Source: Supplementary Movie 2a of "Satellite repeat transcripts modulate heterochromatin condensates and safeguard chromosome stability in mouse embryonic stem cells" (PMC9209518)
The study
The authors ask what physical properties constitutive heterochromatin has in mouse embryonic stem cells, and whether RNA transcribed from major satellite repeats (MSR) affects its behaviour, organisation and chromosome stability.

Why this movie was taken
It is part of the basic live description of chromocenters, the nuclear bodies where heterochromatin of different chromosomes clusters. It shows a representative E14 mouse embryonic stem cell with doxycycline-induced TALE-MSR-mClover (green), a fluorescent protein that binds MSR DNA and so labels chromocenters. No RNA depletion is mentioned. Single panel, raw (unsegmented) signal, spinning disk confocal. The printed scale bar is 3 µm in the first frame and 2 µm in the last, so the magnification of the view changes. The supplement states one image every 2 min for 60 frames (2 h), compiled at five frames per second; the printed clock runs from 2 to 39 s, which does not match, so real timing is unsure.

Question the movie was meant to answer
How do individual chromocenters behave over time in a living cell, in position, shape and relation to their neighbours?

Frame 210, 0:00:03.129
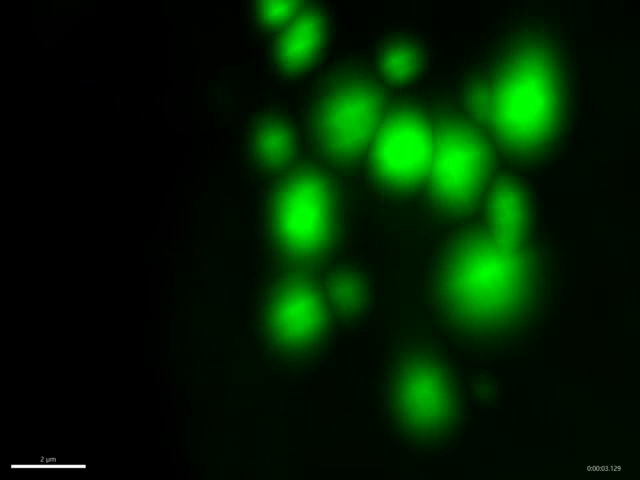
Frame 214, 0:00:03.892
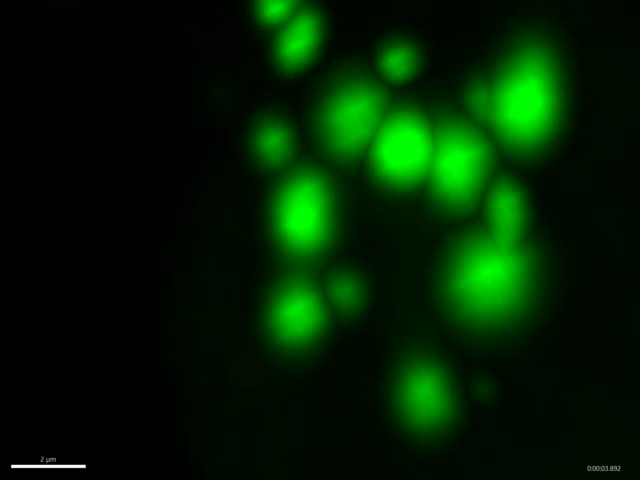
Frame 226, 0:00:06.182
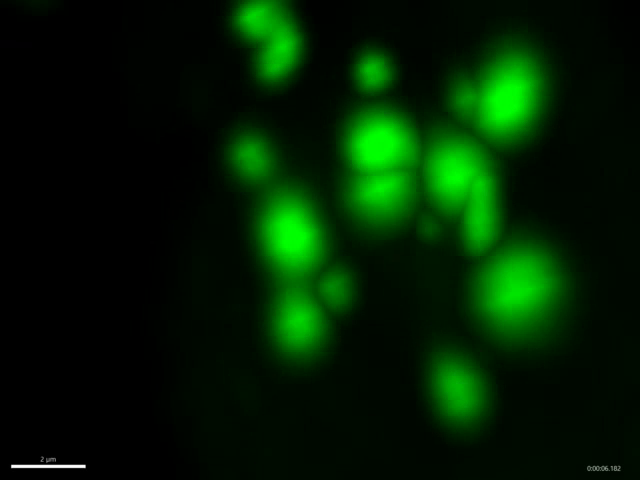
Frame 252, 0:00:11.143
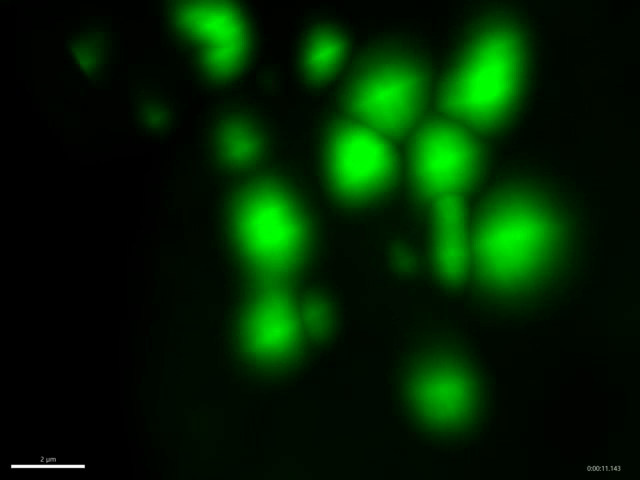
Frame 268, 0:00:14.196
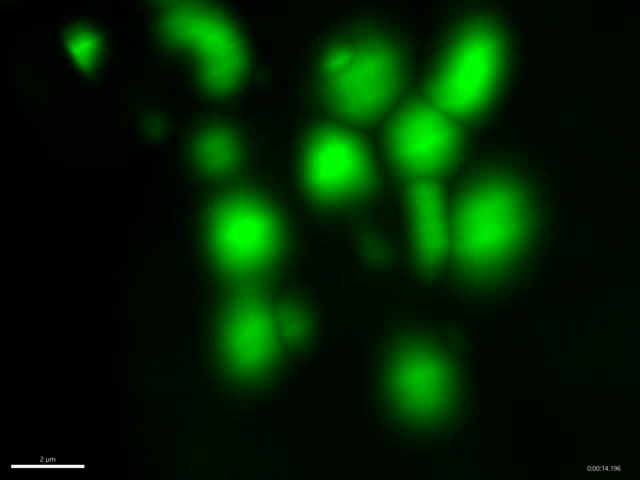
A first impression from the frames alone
Two chromocenters link, loosen, then join lastingly, but stop at a dumbbell or club. Seen: the signal between the two rises, falls and rises again. The centres then close from about 2.8 to 1.9 µm between about 25 and 34 s, the neck fills, and the joined body holds a club shape through the last five volumes. Inference: repeated contact followed by arrested joining suggests a weak adhesive or entanglement step, then chromatin too cross-linked or viscous to round up. A simple low-viscosity droplet would not be expected to hold such a shape for minutes. The alternatives are unresolved contact without mixing, or slow liquid relaxation.

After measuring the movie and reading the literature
Two heterochromatin bodies touch, loosen, then stay joined
In one pair in one mouse stem cell, two large heterochromatin bodies come together, loosen and then stay together as a club to the end of the movie, but blur prevents telling true merging from two bodies pressed together, and joining and separating is what the movie was published to show.

Mouse chromocenters are clusters of pericentromeric heterochromatin, and this movie was published to show that they separate and coalesce. The first reader picked one pair that links, loosens, then joins and keeps a club shape. The tests that would show merging or arrest (gap in raw stacks, mixing, longer recording) cannot be run here, so cause is untested.

The observation holds for this one pair in one cell. Frames 210-399 contain 38 volumes and the printed clock is the volume number, so at the stated 2 min interval the event spans over an hour. After scale correction the centres are about 2.5 µm apart, briefly 2.1 µm at volume 6, 2.9 µm by volume 10, then 2.6-2.8 µm, and 2.0 µm in volumes 34-39. At one threshold the pair is joined in 5 of the first 27 volumes and in all of the last 11. The early link is the weaker part. Aspect ratio falls from 3.1 to 2.2-2.4, then stays level. The camera only zooms. Fits to the other bodies do not predict the shortening, but one other body fits as badly and also moves, so turning or deformation of the nucleus is not excluded.

The interpretation is not established. The pair is probably stacked near the optical axis (inference), with sections 0.5 µm apart. The two bodies' own blurred edges account for the neck in 5 of the last 6 volumes, yet in 17 of 38 volumes overall the neck is brighter than that sum. Simulated spheres that never mix give a similar neck if axial blur is large, and too dim a neck if it is small; the blur was assumed. Contact and slow merging remain equally open. Failure to round over about ten volumes does not show arrest: human nucleoli, accepted as liquid-like, take hours (PMC6879204).

The behaviour is in the source paper in kind and in picture. The text cites this movie for separation and coalescence, Fig. 1c shows a body parting and rejoining, Fig. 2e counts such events, and Movie 2b draws surfaces on this pair that join, part and join. In another nucleus, Movie 2c, a bridge breaks and a lump stays irregular, but the full sequence is not repeated. What I did not find in the passages read is the shape after joining, which a referee wanted as a route to viscosity. The Supplementary Figures PDF was not opened.

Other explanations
1. Contact without mixing, neck made by blur: about 40%. For: tail-sum in 5 of 6 late volumes; simulation at axial sigma 0.35-0.5 µm. Against: neck exceeds tail-sum in 17 of 38 volumes; simulation fails at sigma 0.2 µm; some other touching bodies keep a dark seam, though these may lie at different depths.
2. Ordinary slow liquid coalescence, still relaxing: about 30%. For: neck widens, length shrinks, aspect falls 3.1 to 2.2-2.4; human nucleoli need hours to round (PMC6879204), so 10-20 min of non-rounding does not argue against a liquid. Against: aspect is level over v34-39; no mixing shown.
3. Arrested joining of cross-linked or viscous chromatin (the reader's choice): about 15%. For: that level aspect; the irregular lump in 2c (by eye). Against: 1 pair, about 10 volumes, no mixing or longer record.
4. Apparent shortening mainly from nuclear tilt or deformation: about 15%. For: L's rank-3 misfit equals D's, and D also rises. Against: affine and rigid predictions of the distance; systematic residual in L (+0.33 early, -0.30 late).

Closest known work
Nearest: PMC9209518 (source, opened): same cell, cleavage and coalescence shown and counted. Left as new: only the measured course of one pair (distance, neck, aspect), not a new phenomenon.
PMC6879204 (opened): fusing human nucleoli show a neck for minutes and take hours to round; same slow relaxation, different body.
PMC8613291 (opened): simulated nucleoli, where the chromatin network makes a barrier to coalescence with a thin-bridge dumbbell transition state; model only.
PMC7163299 (opened at search words): mouse chromocenters in fibroblasts lack hallmarks of an HP1 liquid; the passages read did not show pair joining.
PMC10716162 (abstract only): major satellites in oocytes coalesce into chromocenters.
PMC8988007 (abstract only): telomere condensates coalesce when brought together but tethering keeps them apart.

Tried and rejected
Display gain or bleaching as cause of the neck: rejected, lower peak steady or falling. Camera tilt: rejected, near-isotropic zoom. Clock as seconds: rejected, it counts volumes. Nuclear tilt alone: disfavoured by affine and rigid distance predictions, not excluded. Blur alone at every volume: not supported, neck exceeds tail-sum in 17 of 38 volumes. Total intensity as a mixing test: unusable, upper core clipped. A clean common blur axis: only partly supported, coherence fell in late frames.

